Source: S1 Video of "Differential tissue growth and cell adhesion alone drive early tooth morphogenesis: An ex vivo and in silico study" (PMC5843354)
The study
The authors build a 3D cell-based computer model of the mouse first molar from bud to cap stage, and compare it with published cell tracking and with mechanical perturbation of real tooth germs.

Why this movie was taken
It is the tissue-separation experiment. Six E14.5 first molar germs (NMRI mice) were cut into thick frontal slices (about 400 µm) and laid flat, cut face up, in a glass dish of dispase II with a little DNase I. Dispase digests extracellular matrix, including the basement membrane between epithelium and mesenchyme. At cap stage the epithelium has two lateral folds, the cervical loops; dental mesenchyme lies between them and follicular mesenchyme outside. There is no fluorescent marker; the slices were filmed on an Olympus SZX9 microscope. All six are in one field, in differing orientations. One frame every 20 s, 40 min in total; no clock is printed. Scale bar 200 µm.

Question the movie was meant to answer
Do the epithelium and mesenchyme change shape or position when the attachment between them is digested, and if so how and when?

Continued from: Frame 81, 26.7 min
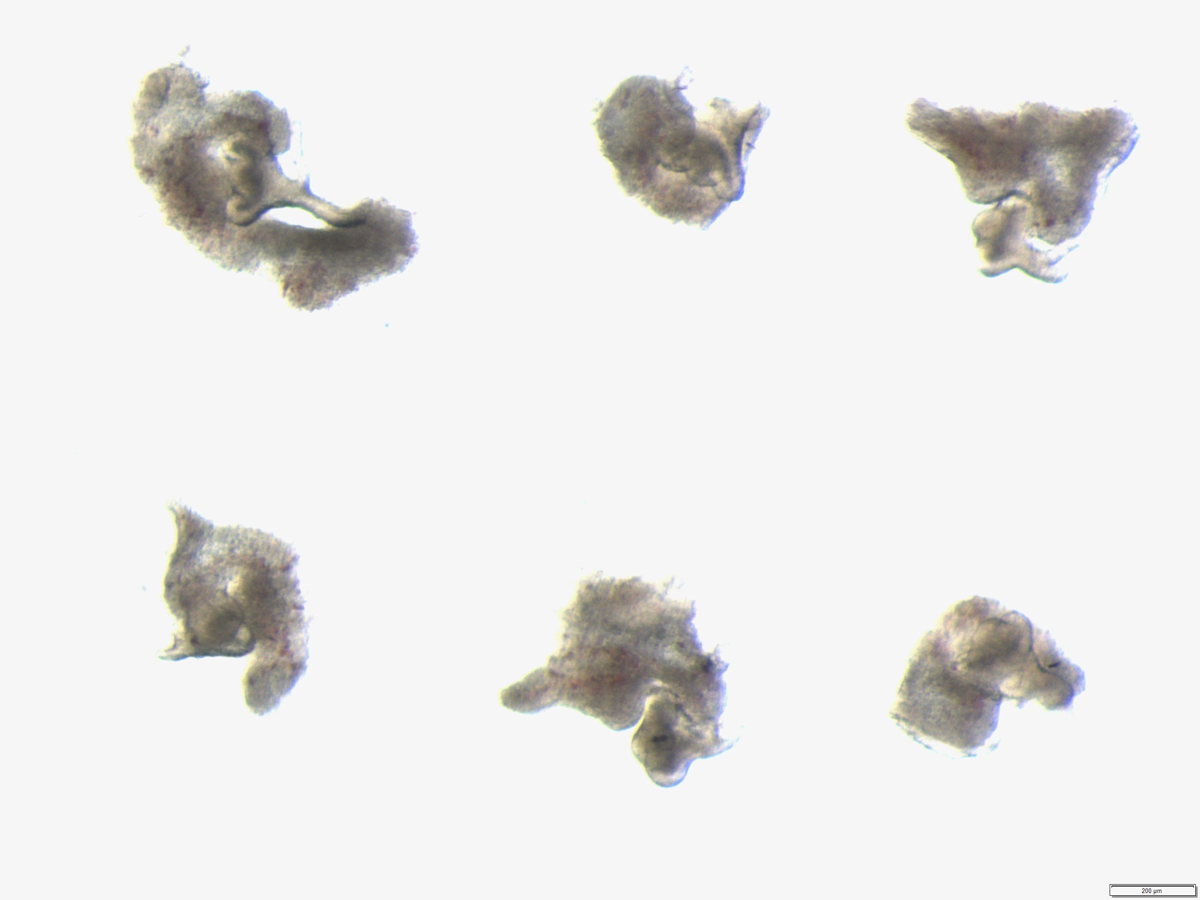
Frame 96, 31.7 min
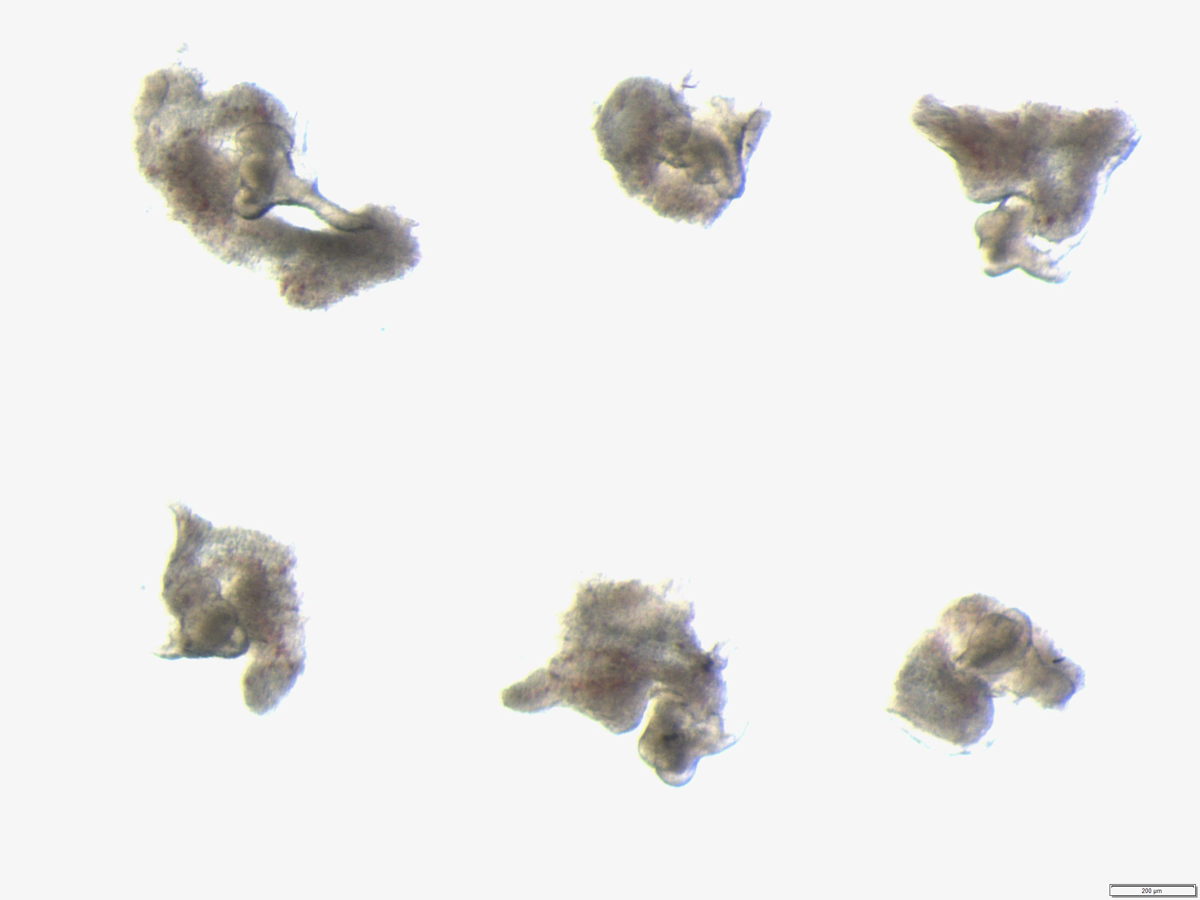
The freed epithelia keep gathering into compact caps, now at a creeping pace. The upper-left germ shows this best: its cap core moves about 20 µm away from the papilla and toward the stalk, and the open, sinuous band above the lower loop gathers into a stubby, lobed body. This shift builds gradually, whereas the mesenchymal flaps sprang away within minutes. The stalk still bridges the slit, which hardly lengthens, so attachment at its ends persists.

The lower-left and lower-right caps gain rounder, better-defined outlines, the top-middle cap looks more knobbly above a widening space, and the lower-middle cap shifts about 25 µm away from the neighbouring lobe, widening their cleft. Cells sharing cadherin junctions and contractile cortices probably minimise the sheet's exposed surface, slowed by tissue viscosity. Rolling out of the focal plane could produce some of the apparent rounding, especially in the upper-left cap.

The mesenchymal flaps freed earlier barely move, and the upper-right cap changes little beyond a wider inner gap. Nowhere do the loops spring open now, even where mesenchyme has left both the outer face and part of the inner face. Neither contact alone seems needed to keep the caps compact over these minutes, though every cap is still attached somewhere.

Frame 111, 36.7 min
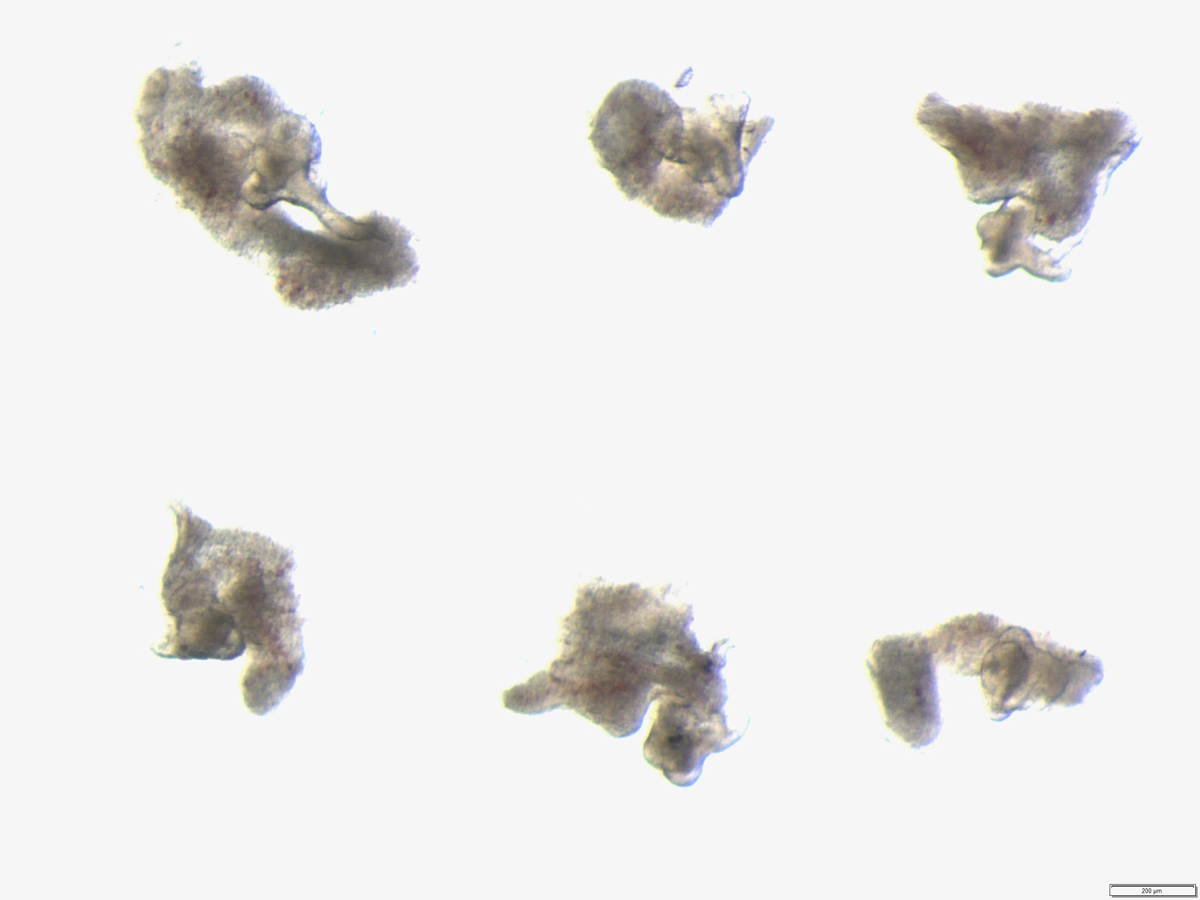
Dispase has now freed the lower-right germ, which had been parting slowly beside its stalk. By about 33.7 min a cleft opens between its epithelial cap and the mesenchymal lobe beside it, and contact at the cap's tip is lost by about 34.5 min. The lobe then swings outward until the cleft is roughly 100 µm wide or more, still hinged on a bridge of tissue. Taking about three minutes, this looks like bent mesenchyme straightening as adhesion gives way progressively, rather than snapping free. So stress can stay stored in a lobe for over half an hour while its last attachments hold. The lobe also narrows, perhaps by turning edge-on.

The exposed cap turns and stays compact, with a pointed tip, supporting the idea that outer mesenchyme is not what holds the fold at this stage.

Throughout the interval, the upper-left cap emerges steadily, ending about 55 µm further past its mesenchymal margin, while its stalk still spans the slit. It is probably slipping or rolling free. The top-middle germ's pale outer sheet spreads open, and the margin of its overlapping mesenchymal lobe withdraws about 20 µm across the epithelium, the first sign of that lobe moving since it came to rest there. The other three germs barely change.

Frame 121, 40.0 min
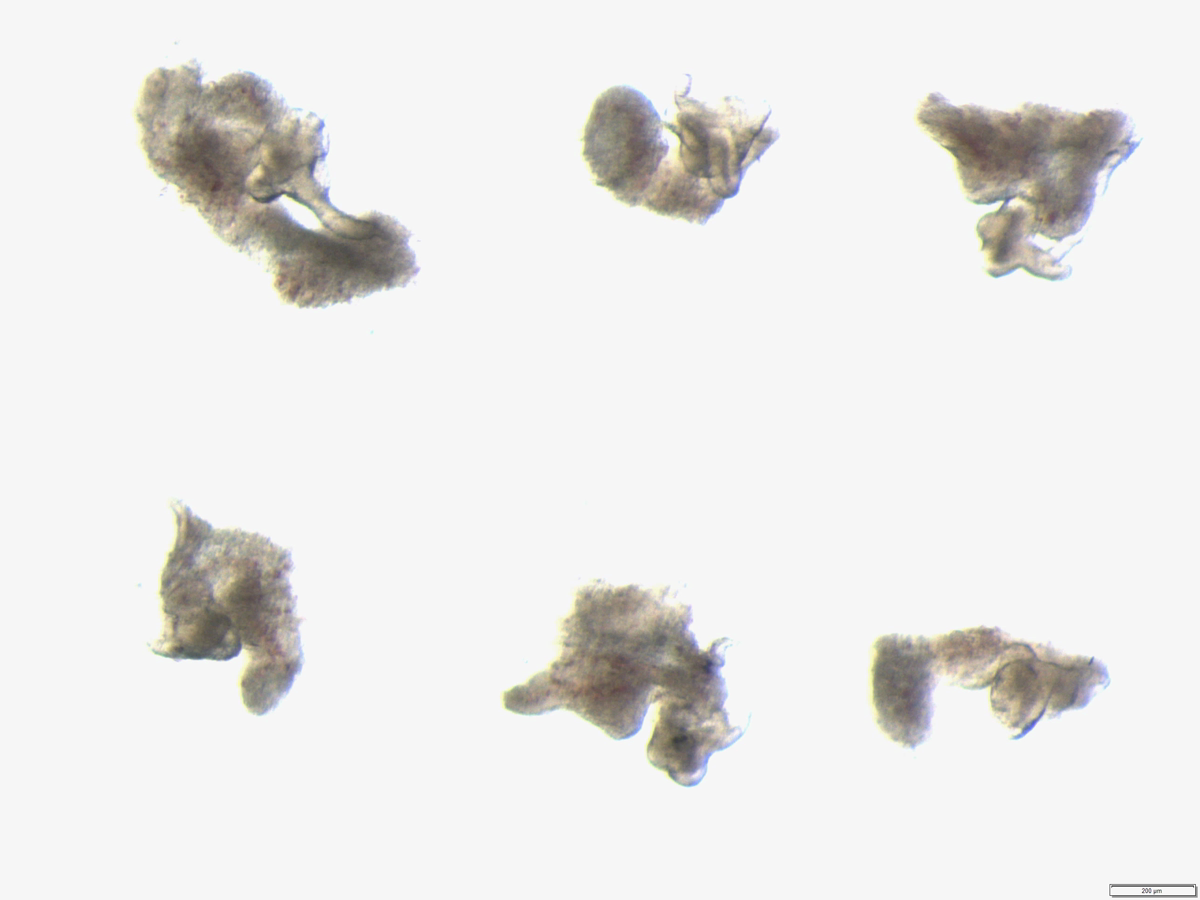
Dispase now frees the top-middle mesenchymal lobe completely. The lobe, which had lain overlapping the pale epithelium, jumps back about 35 µm within 20 s at about 39 min. A cleft is clear in the next frame, crossed by a thin strand, and widens to roughly 40–50 µm by 40 min. The lobe pulls back into a smooth oval, still hinged to mesenchyme below, while the epithelium bunches into tighter, parallel folds. Both tissues were probably held stretched or bent by their remaining attachment, though tilting may exaggerate the lobe's rounding.

The lower-right germ keeps creeping: its cap turns and rounds, and the cleft widens about another 30 µm. The upper-left cap and its papilla shift together, without parting further; the other three barely change.

Across the movie, separation is staggered and often abrupt: mesenchyme springs outward, while the epithelium compacts and does not flatten. Other work reports that removing all the mesenchyme at this stage makes the cervical loops splay, and that at a later stage cutting the papilla does so too (PMC12079774). Here only the upper-right loop clearly opened its hook, and in no germ did the mesenchyme leave completely. The epithelium therefore probably keeps part of its fold by itself for tens of minutes, while tension in mesenchyme may set how tightly the loops are drawn in.

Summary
The cap-stage molar behaves as two mechanically coupled tissues: a cohesive, folded epithelium and mesenchyme bent around it, attached through basement membrane. In dispase, all six germs stayed largely assembled for about 10 min, with only drifting flaps, sharpening borders and a first narrow cleft. Attachment then failed germ by germ. Outer mesenchyme swung away in the lower-middle germ at about 11 min and in the upper-right from 13.7 min, while the lower-left split more gently. The top-middle lobe left its stalk at about 14–15 min but stayed overlapping the cap. A slit opened beside the upper-left stalk at 17–18 min. The lower-right lobe swung free from 33–34 min and the top-middle lobe at about 39 min. The upper-right recoil decayed from about 130 to 16 µm per 20 s within three minutes, as expected of stored stress relaxing against viscous drag. From about 15–25 min gaps also opened on the inner, papilla side of several caps, and the epithelia slowly gathered into rounder bodies. Cadherin junctions and cortical tension probably kept each sheet coherent, but neither was imaged.

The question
Yes, both tissues change shape and position. Outer mesenchyme unbends away from the cap within seconds to minutes of local detachment, while the epithelium mainly shifts, rounds and compacts over tens of minutes without unfolding flat; the upper-right loop opens its hook as the mesenchyme leaves. The 10.0 and 21.7 min frames bracket the early releases; 31.7 and 40.0 min show the late ones and the compact upper-left cap. The movie answers whether and when clearly, but how only partly. It has no enzyme-free control, tissues tilt out of focus, and papilla and follicle are not labelled. It therefore cannot separate elastic recoil from active contraction, or show that the epithelium holds its fold alone.

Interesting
Release times differ by nearly 30 min, yet individual openings are often rapid. In the lower-middle and upper-left germs a slit forms partway along the interface while its ends still hold. Adhesion may fail beyond a threshold, like peeling, with timing set by enzyme access and cut geometry. The pattern is clear, the cause uncertain; vary slice thickness and dispase dose, and stain laminin and collagen IV at fixed times.

The upper-left cap moves about 35 µm away from its papilla after 27 min, toward a stalk still attached at its far end. The stalk may pull, or mesenchyme may squeeze the cap out. I am moderately sure of the displacement, less of its cause, since rolling could contribute. Cut the stalk beforehand, or inhibit myosin with blebbistatin, and image in 3D.

The caps here gather more than they splay, although other work reports that cervical loops spring outward when mesenchyme is removed at E14.5 and, at a later stage, when the papilla is cut, and that isolated later-stage epithelium loses its shape within about 3 h (PMC12079774). Mesenchyme that stays partly attached, or slow rounding that masks an early opening, could reconcile these. My confidence is low; label both tissues, and measure the distance between loop tips before and after complete separation.

